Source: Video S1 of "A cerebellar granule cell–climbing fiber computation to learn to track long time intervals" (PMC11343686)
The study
The authors image two kinds of input to cerebellar Purkinje cells, granule cells and climbing fibers, at the same time in awake mice. Over days, water-restricted mice learn to push a robotic handle with a forelimb for a water reward that comes after a delay.

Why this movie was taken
It is an example of the raw simultaneous two-photon recording, in the right vermis of lobule VI. Left (green): granule cells expressing GCaMP6f from a transgene (Math1-Cre/Ai93/ztTA), cell bodies about 150–300 µm deep, 920 nm laser. Right (red): Purkinje cell dendrites expressing virally delivered R-CaMP2, about 50 µm deep, directly above the granule cells, 1064 nm laser. Both indicators brighten when calcium rises; the dendritic signal is used as a readout of climbing fiber input. Each panel is about 235 × 235 µm. Recorded at 22.5 or 30 Hz (which one is not stated for this movie), downsampled 6x in time, played at 4x real speed. No clock, scale bar or task markers are printed.

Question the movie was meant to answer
Can activity of individual granule cells and Purkinje cell dendrites be seen at the same time in one region, and what does it look like over time in each?

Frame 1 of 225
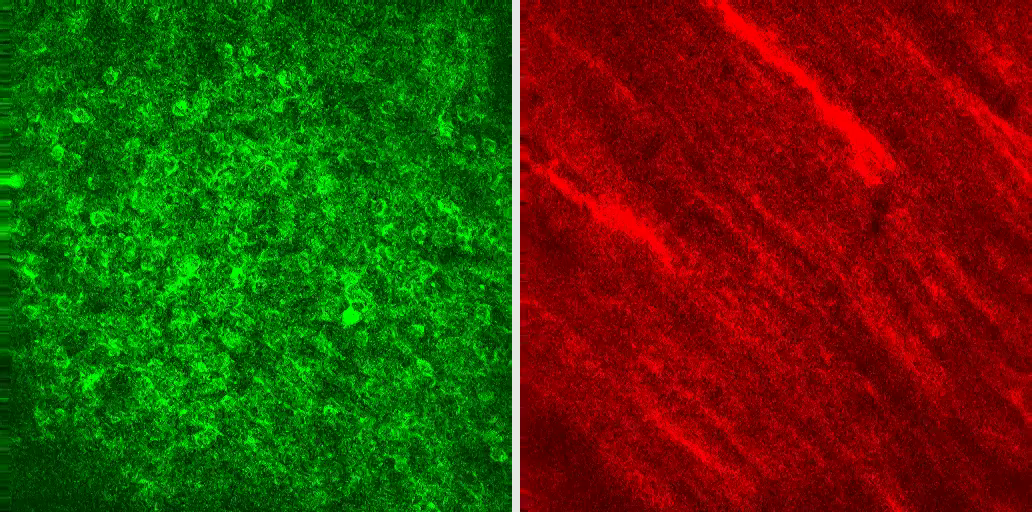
This is a two-layer cerebellar circuit. Granule cells receive mossy fiber input and send axons up to the molecular layer, where they become parallel fibers that contact many Purkinje cell dendrites. Each adult Purkinje cell also usually receives one climbing fiber from the inferior olive, and each climbing fiber spike triggers a large calcium influx across the dendritic tree. Recording both layers in an awake mouse tests whether the two inputs can be followed together at single-cell resolution, in animals that learn to push for a delayed reward.

The granule cells are packed as rings roughly 6–7 µm wide, because GCaMP6f fills the thin cytoplasm but is largely kept out of the nucleus. Most are dim, and one soma is filled and far brighter than its neighbors: it may be strongly active, or simply overloaded with indicator.

Above them, the Purkinje arbors appear as parallel stripes because each flat, parasagittal tree is cut nearly edge-on, so the stripes probably mark the parasagittal axis. Two dendrites have much stronger R-CaMP2 signal than the faint others, and one stays bright for over 100 µm before ending bluntly. That fits recent climbing fiber input to those cells, but uneven viral expression could look the same until the signal is seen to rise or decay.

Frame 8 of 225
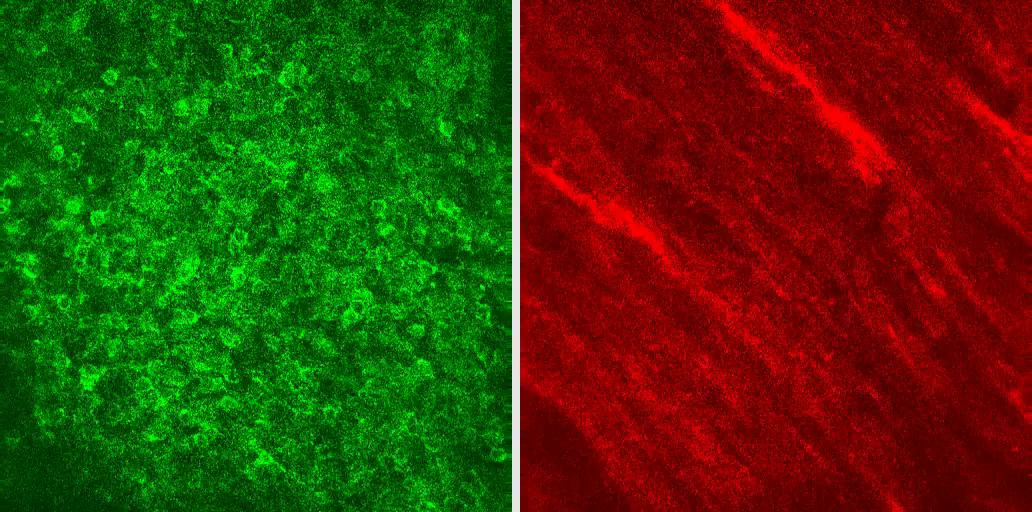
Both cell layers are now showing calcium changes, on different timescales. The filled granule cell was active rather than simply overloaded with indicator: its GCaMP6f signal stays high at first, then falls over roughly a second, leaving a dim soma like its neighbors. Nearby rings stay in place and in focus, so tissue movement is an unlikely cause. The fade probably reflects mossy fiber-driven firing that slowed or stopped, followed by calcium clearance. Elsewhere a granule cell brightens beside one that was already bright, and both remain so: activity differs from cell to cell.

Purkinje dendrites change faster. Early on, several parallel stripes brighten together and fade within about half a second. Later the upper strong dendrite brightens by about 15% and widens for a single movie frame, together with the lower stripes and a stripe near the field edge, so this too is an event shared by several cells. Both fit climbing fiber input; in other work, electrical coupling in the inferior olive promotes such synchrony. The two strongest dendrites never go dark, so high indicator expression probably accounts for much of their steady signal, with transients riding on top.

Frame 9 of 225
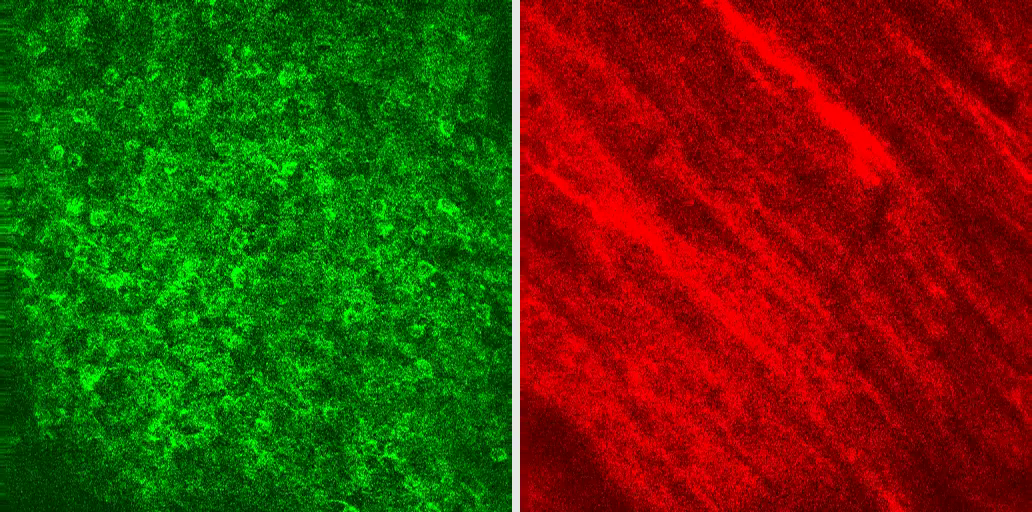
Many neighboring Purkinje cells take in calcium almost together, most likely because their climbing fibers fired in near synchrony. Within one movie frame, about 0.2–0.27 s, R-CaMP2 rises across roughly four-fifths of the field: by about 20% in the upper strong dendrite, 30% in the lower one and its neighbors, and 40% in the band that now continues well beyond the lower dendrite's former end. Dark gaps remain between stripes, and the rise is uneven, so a uniform gain change is unlikely. Calcium rising along long stretches of dendrite fits climbing fiber spikes better than local parallel fiber input. Shared olivary drive or electrical coupling could align the cells, but this frame rate cannot resolve millisecond synchrony.

The granule cells show no matching population-wide rise. A few scattered somata brighten, hardly any fade, and most rings keep similar brightness. Streaks at the edge of their panel show that motion was being corrected, so the mouse may have moved. No task marker links the dendritic event to a push or reward.

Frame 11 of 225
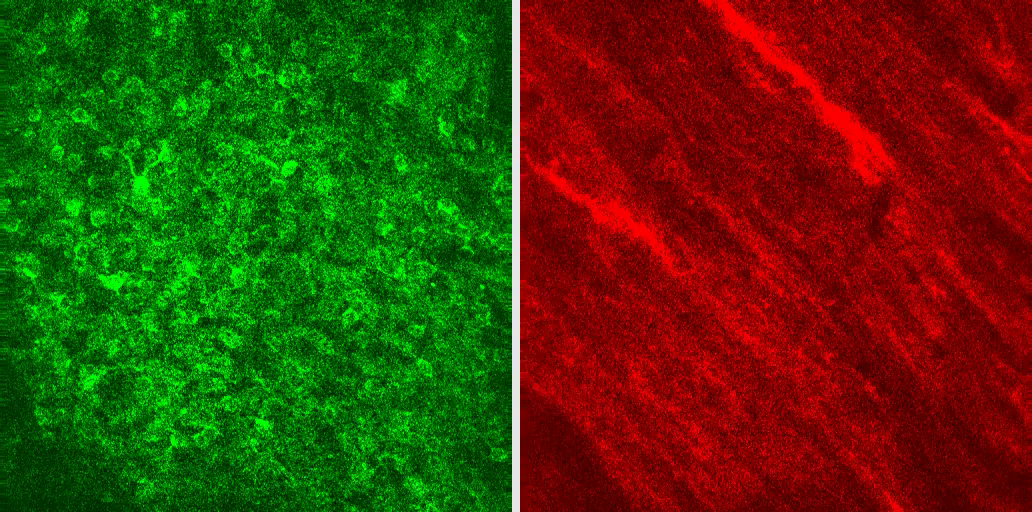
The Purkinje dendrites are clearing the calcium from their shared event while a few granule cells become active one by one. R-CaMP2 loses about 40% of its rise within one movie frame and nearly three-quarters after two, about 0.4–0.5 s. That fits a brief climbing fiber spike followed by calcium pumping and buffering, though indicator kinetics also shape the decay. The two strongest dendrites stay bright, supporting high expression. Beyond the lower one's blunt end only a faint, partly separate patch remains, so the earlier continuous band may have included another Purkinje cell in line with it.

Among the granule cells, two scattered somata brighten first; a third then lights up within a single frame, revealing thin processes that are probably its short dendrites, where mossy fibers synapse. Nearby rings hold their positions, so firing is likelier than a focus shift. These onsets follow the dendritic peak, but one sequence cannot show a causal link.

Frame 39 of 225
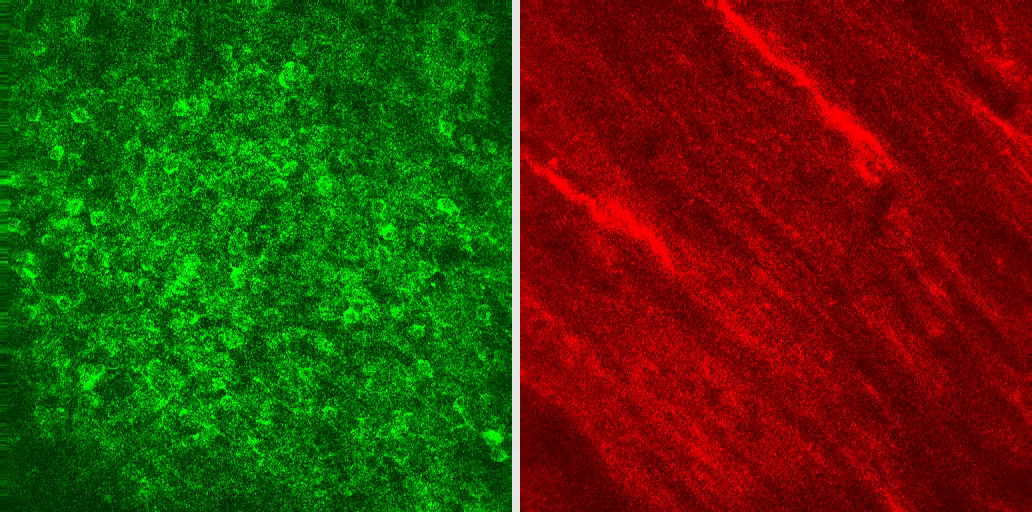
Over these 6–7 s, granule cells scattered across the field switch on together, twice, as a shared mossy fiber drive would produce. A tight cluster lights up first, and within a frame or two about two dozen somata, spread over some 200 µm, are bright with it. They stay on for roughly 1–1.5 s, go dim for about a second, then flare again for about half a second. Far more cells brighten than dim, and the same somata return in place, so firing is likelier than a focus shift. Other cells keep their own schedule: the cell with processes lights up repeatedly, including between the two shared bouts, and at the end a different cell near the field edge brightens with a long thin process.

The Purkinje cells receive brief climbing fiber input in shifting combinations. As the first granule bout begins, R-CaMP2 rises in the lower strong dendrite, the nearby stripes and the band beyond its end, while the upper strong dendrite stays at its baseline; it joins only about 0.6–0.8 s later. A second rise covers half the field and comes one or two frames before the second granule bout. A third, strongest in the lower stripes, has no granule bout after it. The layers may therefore share a drive at times, but neither simply follows the other.

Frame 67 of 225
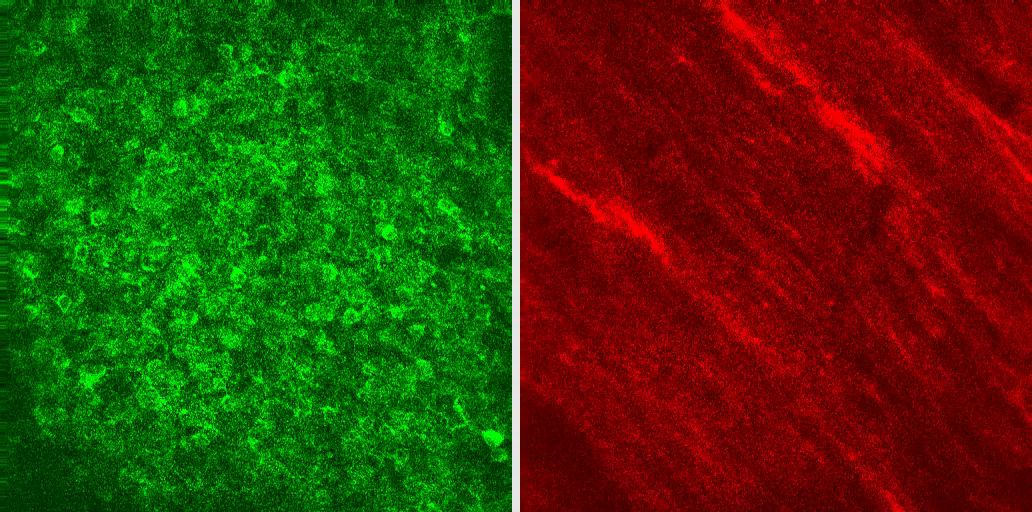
Over these 6–7 s, a broad climbing fiber event opens the interval and smaller ones follow, while granule cells switch on singly or in small clusters. At first R-CaMP2 jumps within one movie frame across more than half the field, most strongly in the lower stripes, the lower strong dendrite and the band beyond it, then falls steeply in the next frame. Soon afterward the stripe beyond the upper strong dendrite brightens almost alone, by about 25%, so it is probably a separate Purkinje cell. The dendrites then stay near baseline for about 2 s before two more modest shared rises, the first including the upper strong dendrite.

The scattered granule group does not answer the opening event. The cell with a thin process goes dark for about 4–5 s, then lights up again in the same place, as renewed mossy fiber drive would produce. Between its bright periods a tight cluster of granule cells flares twice, each time within about half a second of one of the later dendritic rises, and the second flare draws in a few distant cells. Neighbors can share a mossy fiber terminal, so common input is possible but untested. Edge streaks are wide during the first flare, so focus may explain some weaker changes there.

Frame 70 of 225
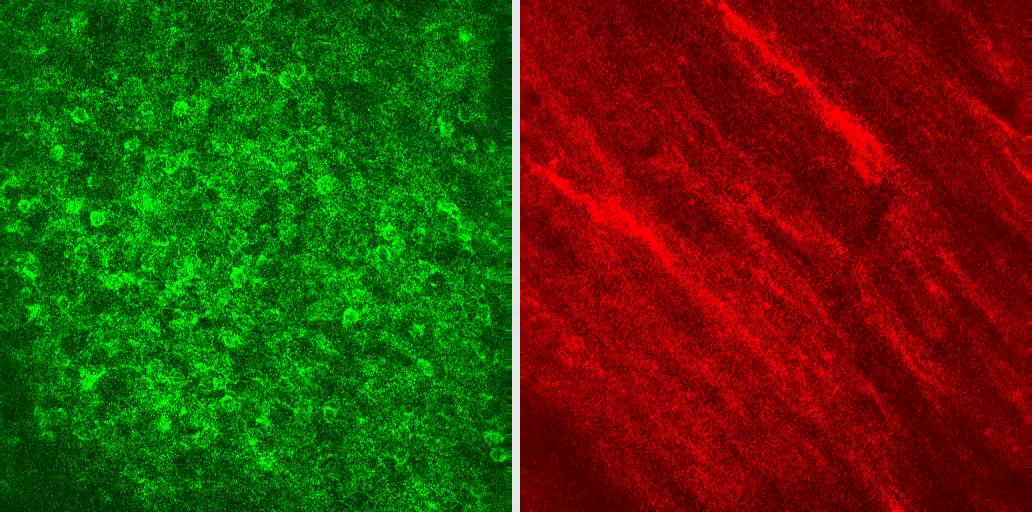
Climbing fiber input is again reaching several Purkinje cells, in a modest event whose participants differ between two successive movie frames. R-CaMP2 is at baseline at first, then makes most of its overall rise in one frame, in a stripe near the field edge, the lower strong dendrite and the lower stripes. About 0.2–0.27 s later the edge stripe has fallen back, while the lower strong dendrite, the band beyond its end and the stripes beside it climb further, to about 20–25% above baseline; the upper strong dendrite changes little. The cells may have been recruited at slightly different times, or some may have received repeated spikes; a spike late in one averaged frame could also look stepped. Only about a third of the field rises, unevenly, so a uniform gain change is unlikely.

Granule cells show no matching broad increase. The cell with the thin process loses that process first, then its soma dims, probably as its firing stops. One distant soma fills in brightly within the last frame, and a few other rings change weakly; the edge streaks shrink over the same interval, so movement may contribute to these smaller changes.

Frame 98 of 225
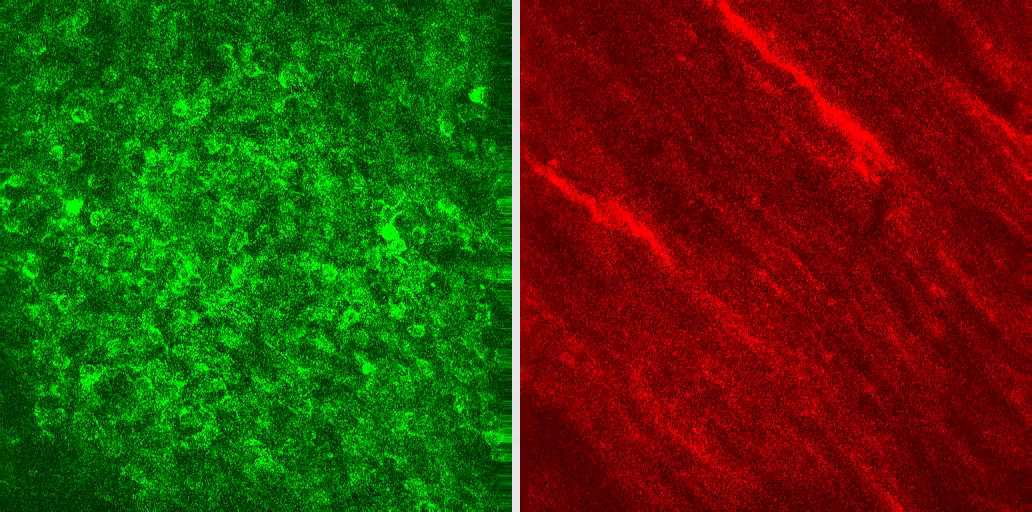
Over these 6–7 s, a few granule cells hold sustained activity while most of the layer is quiet. The edge cell with the thin process is bright for about 3.5–4.5 s. The cell that was filled when the recording began lights up again a little later and stays bright for about 3–4 s. Both probably receive sustained or repeated mossy fiber drive. Another cell at the field edge flares briefly near the start with a thin process, then returns at the end, by which time the first cell is dim and the tight cluster with a few scattered cells is brightening.

Climbing fiber input comes back to Purkinje cells in different combinations. A modest rise includes the stripe beyond the upper strong dendrite; then the upper strong dendrite rises by about 17% almost alone; then the lower one rises while the band beyond its end stays dim. A broad event follows in two waves about 0.4–0.5 s apart, the second covering more than half the field and including both strong dendrites. The last granule cells brighten within about half a second of that second wave. After it the in-line band brightens again more than the lower strong dendrite. These uneven pairings support two Purkinje cells in line, each with its own climbing fiber. Edge streaks return at the end, so focus could affect weaker changes.

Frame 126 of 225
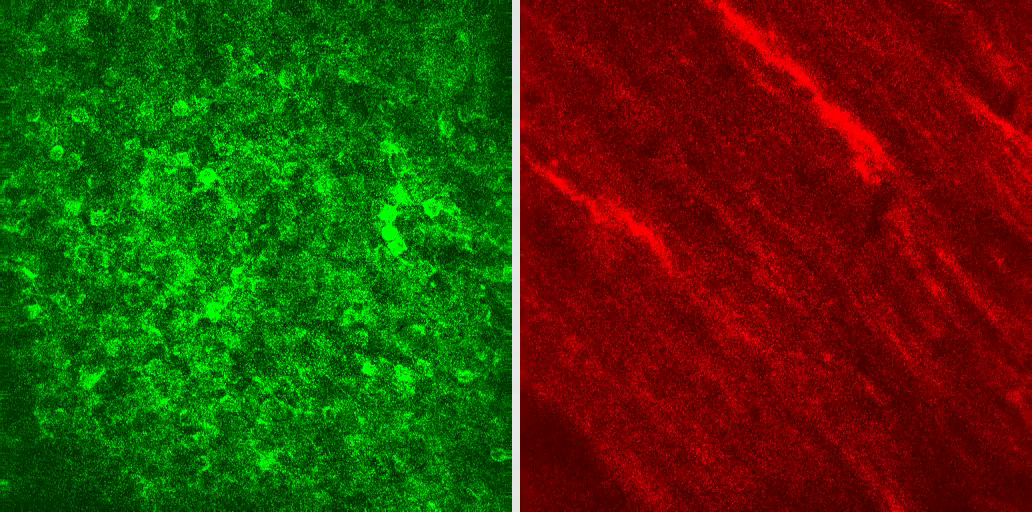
The scattered granule group is becoming active together again, now for longer, as shared and renewed mossy fiber drive would produce. The tight cluster and a dozen or so cells spread across the field light up within two frames, remain raised for about 2–2.7 s, and fade unevenly to dim rings. After about 1.5–2 s of quiet the same cells return together, some showing thin processes that are probably dendrites. Somata keep their positions and almost none dim when the group brightens, favoring activity over drift or focus. The cell filled at the start of the recording stays bright until just before the first bout and goes dim as it begins, so not all granule cells share this drive.

Climbing fiber input keeps changing its targets. R-CaMP2 first rises in the lower stripes, then in the upper strong dendrite one frame before the first granule bout; for most of that bout the dendrites are near baseline, so sustained granule activity does not by itself bring visible dendritic events. During the granule silence, nearly half the field rises, in the lower stripes, the lower strong dendrite and the band beyond it, while the upper strong dendrite stays thin. The upper dendrite and the stripe beyond it rise weakly just before the second bout.

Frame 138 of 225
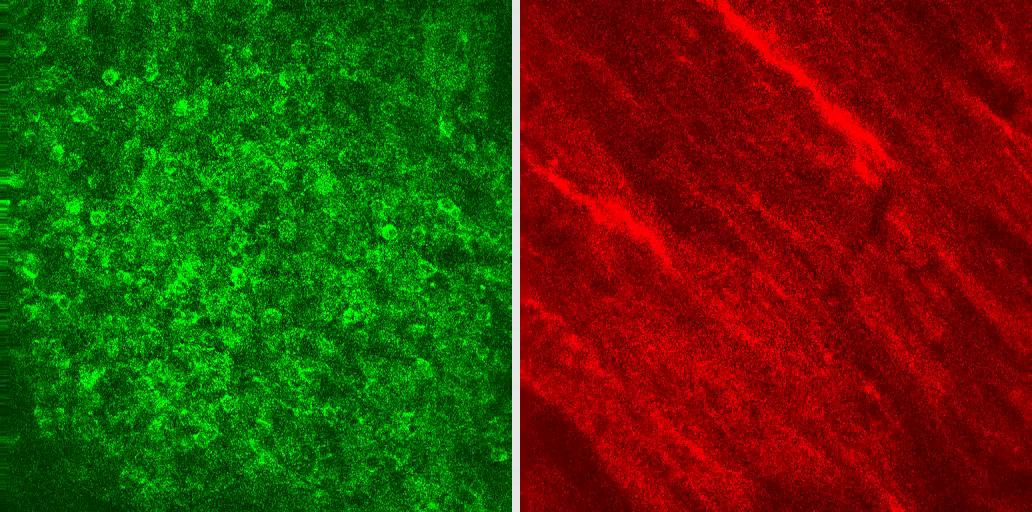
Climbing fibers recruit broad groups of Purkinje cells twice in these 2.4 s or so, while the granule group winds down unevenly. In the first event R-CaMP2 jumps within one movie frame across about two-thirds of the field: the upper strong dendrite and the stripe beyond it rise by 20–25% and the lower stripes by almost as much, but the lower strong dendrite and its in-line band rise only half as far. About a second later that balance reverses, in a weaker rise of the lower dendrite and band. After a quiet spell the second broad event arrives in a single frame. It is strongest in the lower stripes and the in-line band, and it includes both strong dendrites.

As the first event begins, the granule group dims, then brightens again within about half a second, before fading over the next second. One soma of the cluster stays bright throughout while its touching neighbors drop out and return, and finally only dim rings and one modestly bright cell remain. Such staggered behavior suggests that even neighbors differ in mossy fiber input or calcium clearance. The second dendritic event finds the group silent, so the layers show no fixed pairing. Edge streaks are widest in the quiet spell between events, so movement alone does not explain the dendritic rises.

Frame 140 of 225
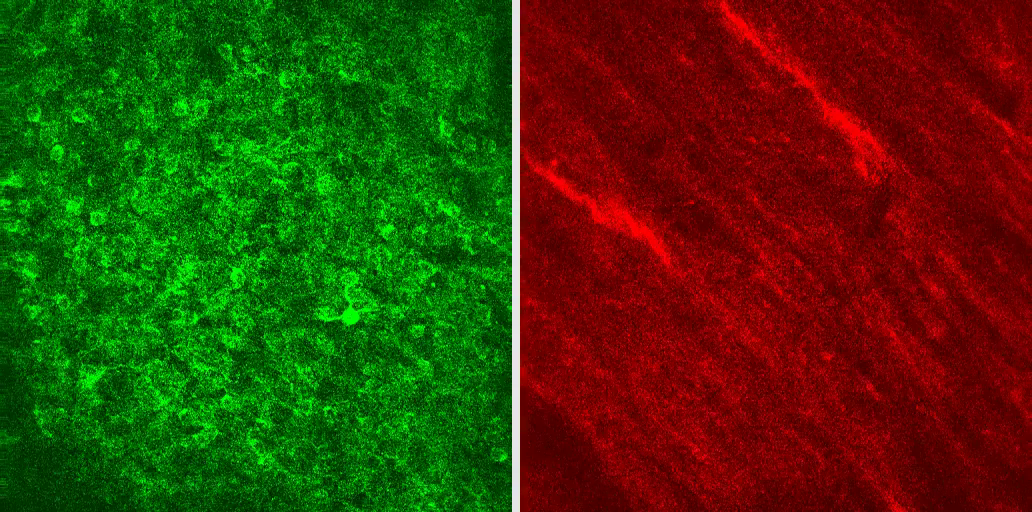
The Purkinje cells are clearing calcium from their shared climbing fiber event as one granule cell becomes strongly active. R-CaMP2 loses about half its rise within the first movie frame and most of the rest in the next. By 0.4–0.5 s the lower stripes are faint again, and the band beyond the lower strong dendrite is only a weak trace. This resembles the decay after the first broad event, as expected from a brief spike followed by calcium clearance and indicator decay. The two strong dendrites stay bright, again fitting high expression.

Among the granule cells, a dim ring fills in brightly within one frame, and one frame later thin processes, probably dendrites, stand out beside it. It is the cell that was filled when the recording began. Renewed mossy fiber drive probably raised its calcium until even these thin processes became visible. The scattered granule group, which was bright until shortly before, stays dark, so this broad dendritic event is followed by one cell's activity rather than the group's. Weaker changes elsewhere could be focus, as edge streaks shrink meanwhile.

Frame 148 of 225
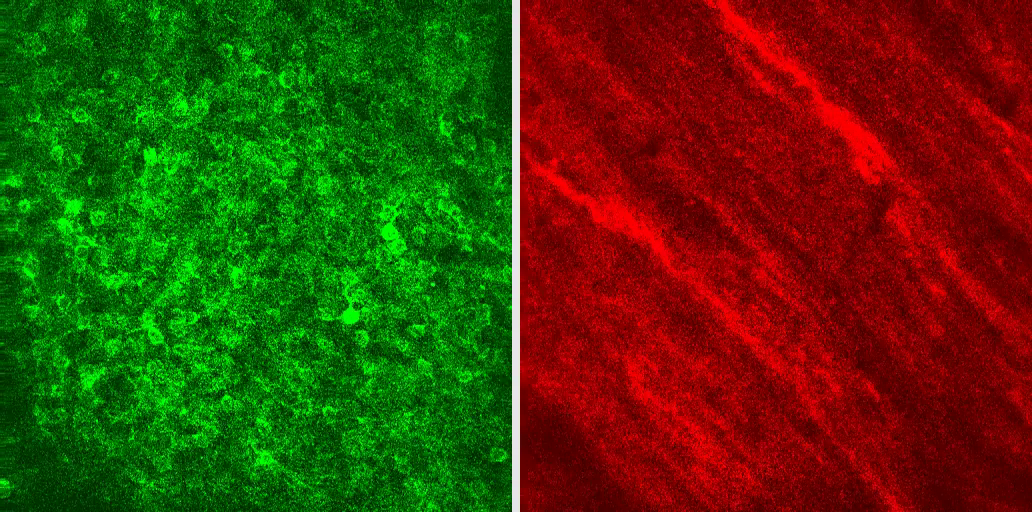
Climbing fibers are recruiting Purkinje cells on both sides of the field again, about 2–2.7 s after the previous shared event. The dendrites first stay near baseline for over a second, apart from modest signal in the upper strong dendrite and the stripe beyond it. R-CaMP2 then rises slightly in the lower strong dendrite and its in-line neighbor, and in the last movie frame strongly across about two-thirds of the field. More than four-fifths of the overall rise falls in that one frame, so most cells were probably recruited nearly together, the small lead coming from a few early spikes. The in-line band gains about 30% and the two strong dendrites nearly 20%, much as in the previous broad event, so the recruited olivary groups are probably similar in extent.

In the same frame as the dendritic peak, the tight granule cell cluster lights up with several scattered somata, while most others change little. The filled cell lost its visible processes and then regained them just beforehand, as renewed mossy fiber drive would produce. Coincident activity could reflect a shared behavioral drive; edge streaks hint at movement, but one coincidence cannot establish it.

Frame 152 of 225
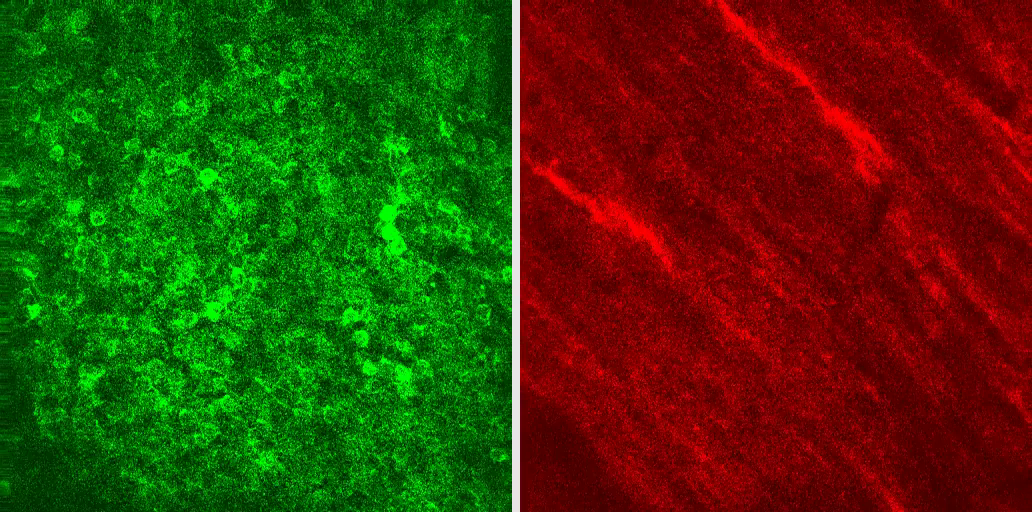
The Purkinje cells are clearing calcium from the shared climbing fiber event while the scattered granule group becomes fully active. R-CaMP2 loses about half its rise within the first movie frame, and by 0.8–1.1 s the in-line neighbor is only a faint patch beyond the lower strong dendrite. The decay is not smooth: about 0.6–0.8 s after the peak, the upper strong dendrite, the stripe beyond it and one near the field edge brighten again as the lower stripes fade, so some cells there probably received later spikes.

The granule cell cluster that lit up at the dendritic peak stays bright throughout, probably from continuing mossy fiber drive. One frame after the peak, somata in a nearby group and others far across the field join it; they are the same cells that were active together before. About a tenth of the visible rings are raised and almost none dim, so a focus shift is unlikely to explain the bout. The filled cell beside the nearby group dims as the group stays on. The bout outlasts the dendritic event, so the two layers may share a behavioral trigger but differ in how long they respond; other broad dendritic events have passed without any such bout.

